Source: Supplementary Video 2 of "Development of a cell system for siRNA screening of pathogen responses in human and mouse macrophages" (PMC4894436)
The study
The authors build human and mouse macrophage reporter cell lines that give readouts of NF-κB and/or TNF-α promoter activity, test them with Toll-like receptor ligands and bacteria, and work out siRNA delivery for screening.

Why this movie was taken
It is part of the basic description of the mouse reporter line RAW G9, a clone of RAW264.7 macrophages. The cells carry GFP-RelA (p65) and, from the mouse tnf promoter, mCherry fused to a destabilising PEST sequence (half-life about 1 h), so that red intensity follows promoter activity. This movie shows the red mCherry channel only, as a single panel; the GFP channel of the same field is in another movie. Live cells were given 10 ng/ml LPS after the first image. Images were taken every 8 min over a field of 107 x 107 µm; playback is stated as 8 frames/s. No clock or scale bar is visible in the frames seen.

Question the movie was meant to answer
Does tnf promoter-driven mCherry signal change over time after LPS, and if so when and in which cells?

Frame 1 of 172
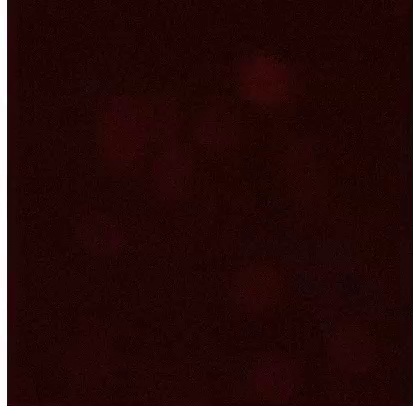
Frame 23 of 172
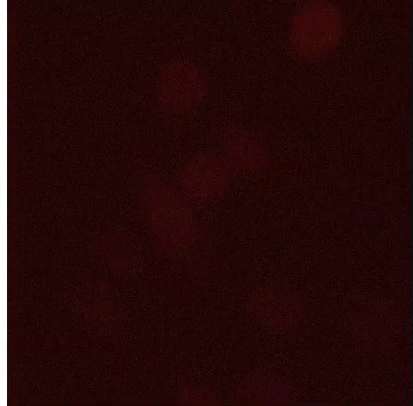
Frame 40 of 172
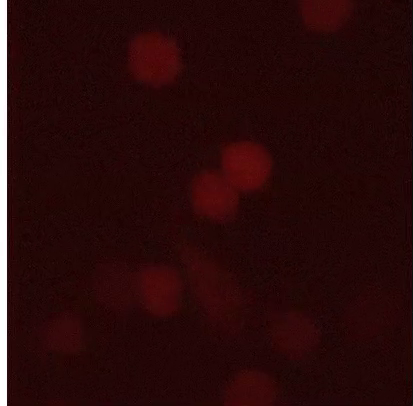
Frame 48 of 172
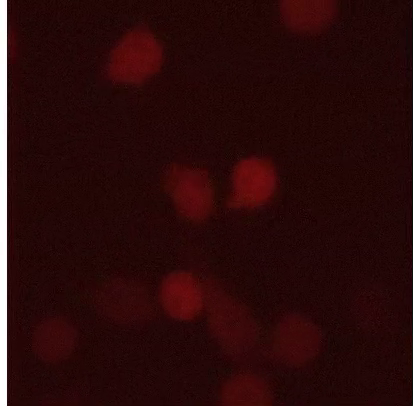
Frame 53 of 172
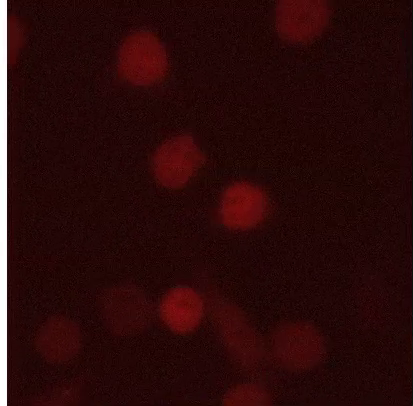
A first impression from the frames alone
A resident macrophage seems never to switch the tnf reporter on. Seen: this cell has a faint haze before LPS, comparable to several neighbours. While they brighten clearly by frames 40-48, it stays near background and may even fade, and a faint cell remains in about the same place through roughly frames 79-113. It is not the 'dimmest central cell' of the notes, which does gain some signal. Inference: it could be a true non-responder (weak TLR4/CD14 signalling, silenced reporter, closed chromatin), or a very flat or out-of-focus cell. In a clonal line, an all-or-none failure beside strong responders would differ from graded variation. Identity is most secure to about frame 54 and less so later, because signal and shape are weak.

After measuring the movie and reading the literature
One macrophage gets the signal, reporter stays silent
In one field of a clonal line of reporter macrophages given bacterial LPS, 1 of 11 followed cells moved its NF-κB protein into the nucleus but kept its TNF-promoter reporter near the resting level for hours, while the other 10 brightened.

A macrophage that meets LPS moves RelA into its nucleus within the hour and then, over many hours, turns on Tnf. This movie shows the second step in red; its companion shows the first in green, in the same cells. The question was whether one faint cell at the right edge truly failed the second step.

Three needed tests could not be run: endogenous TNF in that cell, a second field, and a separation of mCherry from autofluorescence. So the cause stays open. What can be said is a count: of 11 followed cells, 10 brightened and 1 did not. Seven of the ten were followed in one unbroken track; three were joined by eye. A twelfth left early.

The silent cell is a single individual to frame 63 (8.3 h). It meets another cell at frames 11-15, where the two stay distinct, and is overlapped at frames 65-76, so its identity to about 14 h is probable rather than certain. It is not thin or blurred. It sensed LPS: the RelA index rose 2.15-fold, fourth of nine cells by ratio and sixth by absolute peak. Three cells with smaller ratios became bright red. Its own red was 6.6 at rest and 5.8 at frames 40-48, when the seven others had risen 1.8- to 4.9-fold.

Some results soften the claim. Red rises late by 1.36-fold, and glare does not fully explain it, so 'never' is too strong. The dim central cell is weak as well, so this could be the bottom of a graded range. An earlier clue, that the cell also failed to accumulate GFP-RelA, did not hold as evidence, because a strong responder did not accumulate it either.

The first reader's suggestions of failed TLR4 sensing or poor focus thus become unlikely, while a silenced or faulty reporter fits best (inferred). A second class of cells, as opposed to a tail, cannot be shown from one cell.

The paper shows stills and well averages and does not comment on single cells (Figs. 1, 2, 3, 6 and supplement). Variation of TNF mRNA in RAW264.7 cells is known, and integrated NF-κB-driven promoters are known to fire in only some cells of a clone. The earlier single-cell study on this line was not available to read. What is left is one paired live example, useful as a caution: in this line, RelA entry does not guarantee reporter output. TNF staining and re-stimulation in new fields would decide.

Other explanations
Likelihoods are judgements.
1. Graded low tail, not all-or-none: about 22%. For: the dim central cell is weak too (4.5 to about 16) in spite of the long RelA entry; T rises 1.36-fold late. Against: T is below the weakest other cell at frames 40-48 (0.88-fold against 1.8-fold in c1 and 2.7-fold in the dim cell). One cell cannot separate a tail from a second class.
2. Failed or partial LPS sensing: about 8%. Against failed sensing: RelA entry, ratio 2.15. Partial failure (a weak MAPK or TRIF arm) untested.
3. Identity switch: about 5%. Against: unbroken to frame 63, two cells seen apart at both encounters. Weakest at frames 65-76.
4. Thin, flat or defocused cell: about 3%. Against: GFP level and rim sharpness.
5. Bleaching, display scaling or compression: about 2%. Neighbours under the same exposure brighten; the unknown display scaling limits fold values, not the ranking.

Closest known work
Nearest opened: PMC7521480 (passages). RAW264.7 cells after lipid A, smFISH: 90% of cells have over 100 TNF-α mRNAs (255 ± 144), fitted by an on/off switch with about 50 min off time. Same: cell-to-cell variation in TNF transcription, with a low minority. Differs: endogenous mRNA, fixed cells at 3 h, no RelA history of the same cell.
PMC9491597 (opened, passages): clonal lentiviral HIV integrations activate bimodally after TNF, depending on local chromatin. Same: NF-κB-driven integrated promoter, some cells silent in a clone. Differs: T cells, HIV promoter, modelling.
PMC10535884 and PMC10333517 (not opened, abstracts): promoter bursting.
Ref. 19 (Sung et al. 2014, same line) was not found in the open collection and may already show this.
Left as new: only one paired example, RelA entry without reporter output in the same live RAW G9 cell over 8 to 14 h.

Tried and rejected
Rejected: GFP bleed-through; glare as the whole late rise; defocus; low GFP-RelA as predictor (c7 has the lowest GFP and responds); brief RelA entry as predictor (T falls to half at frame 14, five responders at frames 11-14); swap with the teardrop cell. Withdrawn: failure of GFP-RelA to accumulate as evidence of a wider block (c7 does not accumulate it either). T's apparent jump to red 20-28 at about frames 67-76 and 108-120 is a merge with a bright neighbour. Frame-difference peaks every 30 frames look like video key-frames and match no lasting change in T.

